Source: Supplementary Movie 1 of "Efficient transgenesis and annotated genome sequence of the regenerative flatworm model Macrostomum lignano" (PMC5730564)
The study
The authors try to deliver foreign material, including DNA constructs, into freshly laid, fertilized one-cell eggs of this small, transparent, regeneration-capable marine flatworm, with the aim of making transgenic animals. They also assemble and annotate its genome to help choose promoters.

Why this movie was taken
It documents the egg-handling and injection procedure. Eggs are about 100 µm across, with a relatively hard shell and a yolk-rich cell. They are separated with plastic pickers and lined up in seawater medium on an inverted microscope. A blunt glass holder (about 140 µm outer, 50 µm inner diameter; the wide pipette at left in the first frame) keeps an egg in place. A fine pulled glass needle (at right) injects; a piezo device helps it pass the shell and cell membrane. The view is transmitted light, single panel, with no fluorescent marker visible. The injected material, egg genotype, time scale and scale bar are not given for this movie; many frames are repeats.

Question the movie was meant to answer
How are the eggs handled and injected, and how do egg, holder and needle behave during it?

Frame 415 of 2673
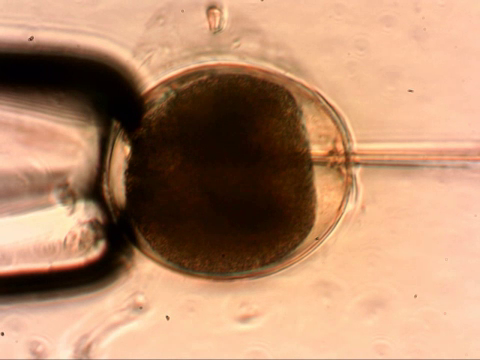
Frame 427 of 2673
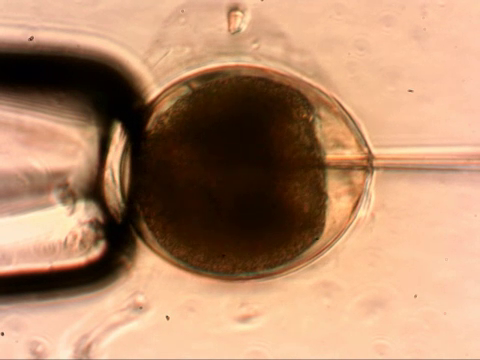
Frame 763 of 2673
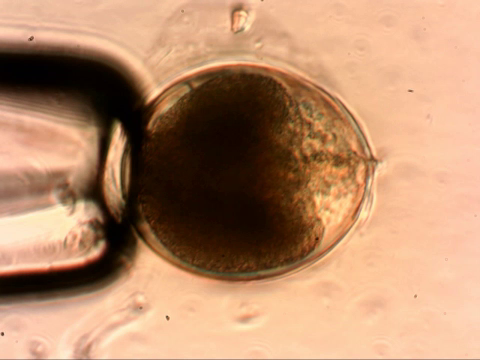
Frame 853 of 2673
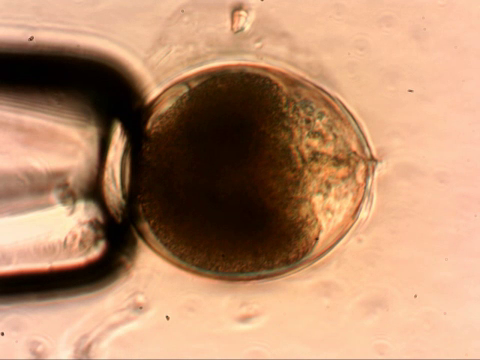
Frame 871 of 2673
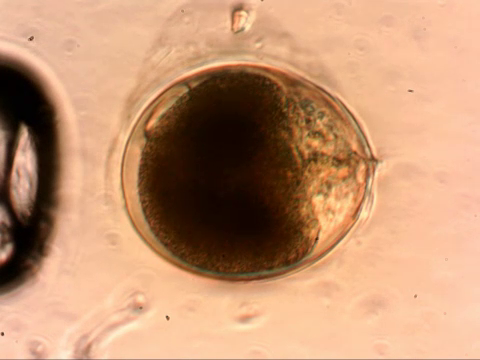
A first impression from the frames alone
The cell surface stays closed around the needle and is visibly disrupted only when the glass slides out. Seen: in both eggs the shaft spans the gap and meets the cell for more than a hundred frames (egg 1 by 277-427, egg 2 by 1837-2083) with no yolk stream, even when egg 2 is pushed and pulled repeatedly. As the shaft slides outward through the shell, the face follows it (egg 1 by 458; egg 2 cone at 2137) and granular, pale material then appears in the gap. Inference: membrane and cortex seal to or stick to the glass, so withdrawal, not entry, is the damaging step. Injection pressure just before withdrawal is confounded with it.

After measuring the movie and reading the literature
Flatworm eggs spill yolk after injection needle withdrawal
In both filmed flatworm eggs no yolk was seen escaping while the glass needle was held in place, and spill appeared after it was pulled back; but only one of the two eggs stayed visibly unchanged until the glass moved, so the movie cannot say that withdrawal is the damaging step.

Two one-cell eggs of Macrostomum lignano are injected in this movie. The first reader proposed that the cell surface stays closed around the glass and is disrupted only when the glass slides out, so withdrawal rather than entry does the harm. The experiments that would prove this (sham entry, recorded pressure, coated glass, membrane dye) were not done, and the one test the movie allows gives one egg for and one against.

What holds in 2 of 2 eggs: no visible yolk stream crosses the fluid gap while the needle is held, and spill appears after pull-back.

What holds in 1 of 2: an unchanged face until the glass moves. I measured a strip just inside the cell edge, following the edge, in both eggs. In egg 2 it does not brighten during the hold. A mark on its shaft then shows the glass moving 16 pixels outward and pausing, and later 24 pixels more. The opening falls inside that second step (frames 2126-2141): the face becomes a straight-sided cone with a spike and a ragged break, and the strip jumps from 26 to 41 gray levels. A surface pulled tight by something gripping the glass is a fair inference. Yet even egg 2 lightens somewhat, from 19 to 25, during the first slide, before it opens.

Egg 1 contradicts 'only'. Over frames 311-416 its shaft shows zero shift at every step, but the strip above the shaft brightens by 56% and doubles in texture, with constant background and a slightly darkening remote region; the dark outline grows 2.3%. Injected fluid is the likely reason, but that is untested. The face turns granular after pull-back begins at 416-421; the start of sliding there cannot be tracked. No cone forms.

The best account is combined: the needle plugs its own hole; pulling it out unplugs the hole and drags the surface, and internal pressure helps. A wound made at entry and hidden by the plug would look identical, so 'withdrawal, not entry' is not shown. None of this reaches beyond these two eggs.

The paper reports 77% survival of water injection and pictures a destroyed embryo, but in the passages read does not say when damage happens. Mammalian work stresses entry and membrane fragility; lipid vesicles can be pressed without breaking and change on withdrawal. What is left as new is the order of events in two eggs. Leakage when a needle leaves is an ordinary injection hazard (established knowledge), so interest is low.

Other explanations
1. Pressure or over-injection does the damage; withdrawal only releases it. For: egg 1 changes with the shaft still; egg 2 lightens before opening; pressure was set by hand. Against: egg 2 is nearly stable in its last pause (strip 25.1 to 26.0, area 29,274 to 29,318) and opens only at the next shaft step. About 0.22 as sole cause; likely main contributor in egg 1.
2. Adhesion or seal, withdrawal the damaging step (first reader). For: cone and spike in egg 2; face follows the shaft in both. Against: egg 1's earlier change; no cone in egg 1; following is partly elastic rebound of a compressed shell and cell. About 0.1 as sole cause.
3. Entry or piezo made the wound and the plugging needle hid it. No visible test: a plugged wound looks the same. Entry and piezo damage are proposed in mammalian eggs. About 0.06 as sole cause, and not excluded as part of the main account.
4. Artefact. Frames 421, 436 and 2131 are blurred, but background is constant and the changes persist. Below 0.02.

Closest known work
Nearest opened: PMC5730564, the source, which reports survival but not when the surface opens. Left as new: only the frame-level order of events in two eggs.
PMC4021875 (opened): a glass needle pressed on a lipid vesicle sometimes does not break the membrane, and withdrawal leaves an inner vesicle. Same: pressing need not break, and the membrane changes on withdrawal. Differs: pure lipid, no yolk spill.
PMC1550249 (opened): human eggs; membranes that break easily on insertion degenerate more. Stresses entry.
PMC12401136 (opened): piezo drilling suspected of damaging the bovine egg membrane. Entry.
PMC9659053 (opened): rupture at puncture linked to poor membrane extensibility.
PMC8446388 (opened): needle 'quickly pulled out' after mouse injection; no withdrawal comparison in the passages read.
PMC8717057 (opened): later M. lignano work with the same protocol; nothing on withdrawal in the passages read.
PMC3855702, PMC6219564 (opened): Ciona and Aiptasia injection; no leak timing in the passages read.

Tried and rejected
Blur, exposure or repeated frames as cause: rejected. That face lightening comes merely from holding a needle in place or from a moving edge: rejected by the matched edge-following strip, present in egg 1 and absent in egg 2's hold. That egg 2 stays wholly unchanged until it opens: rejected, it lightens during the first slide. Tracking egg 1's shaft over 416-436: unreliable. Thin wisps in egg 1's gap at 421-431 not counted as yolk, since unfolding shell creases look alike. Lower gap of egg 1 at 436-481 not scorable because the face filled it. The bright/dark patch outside the shell at 436 was not interpreted. Searches on coating and withdrawal damage found nothing directly on point.

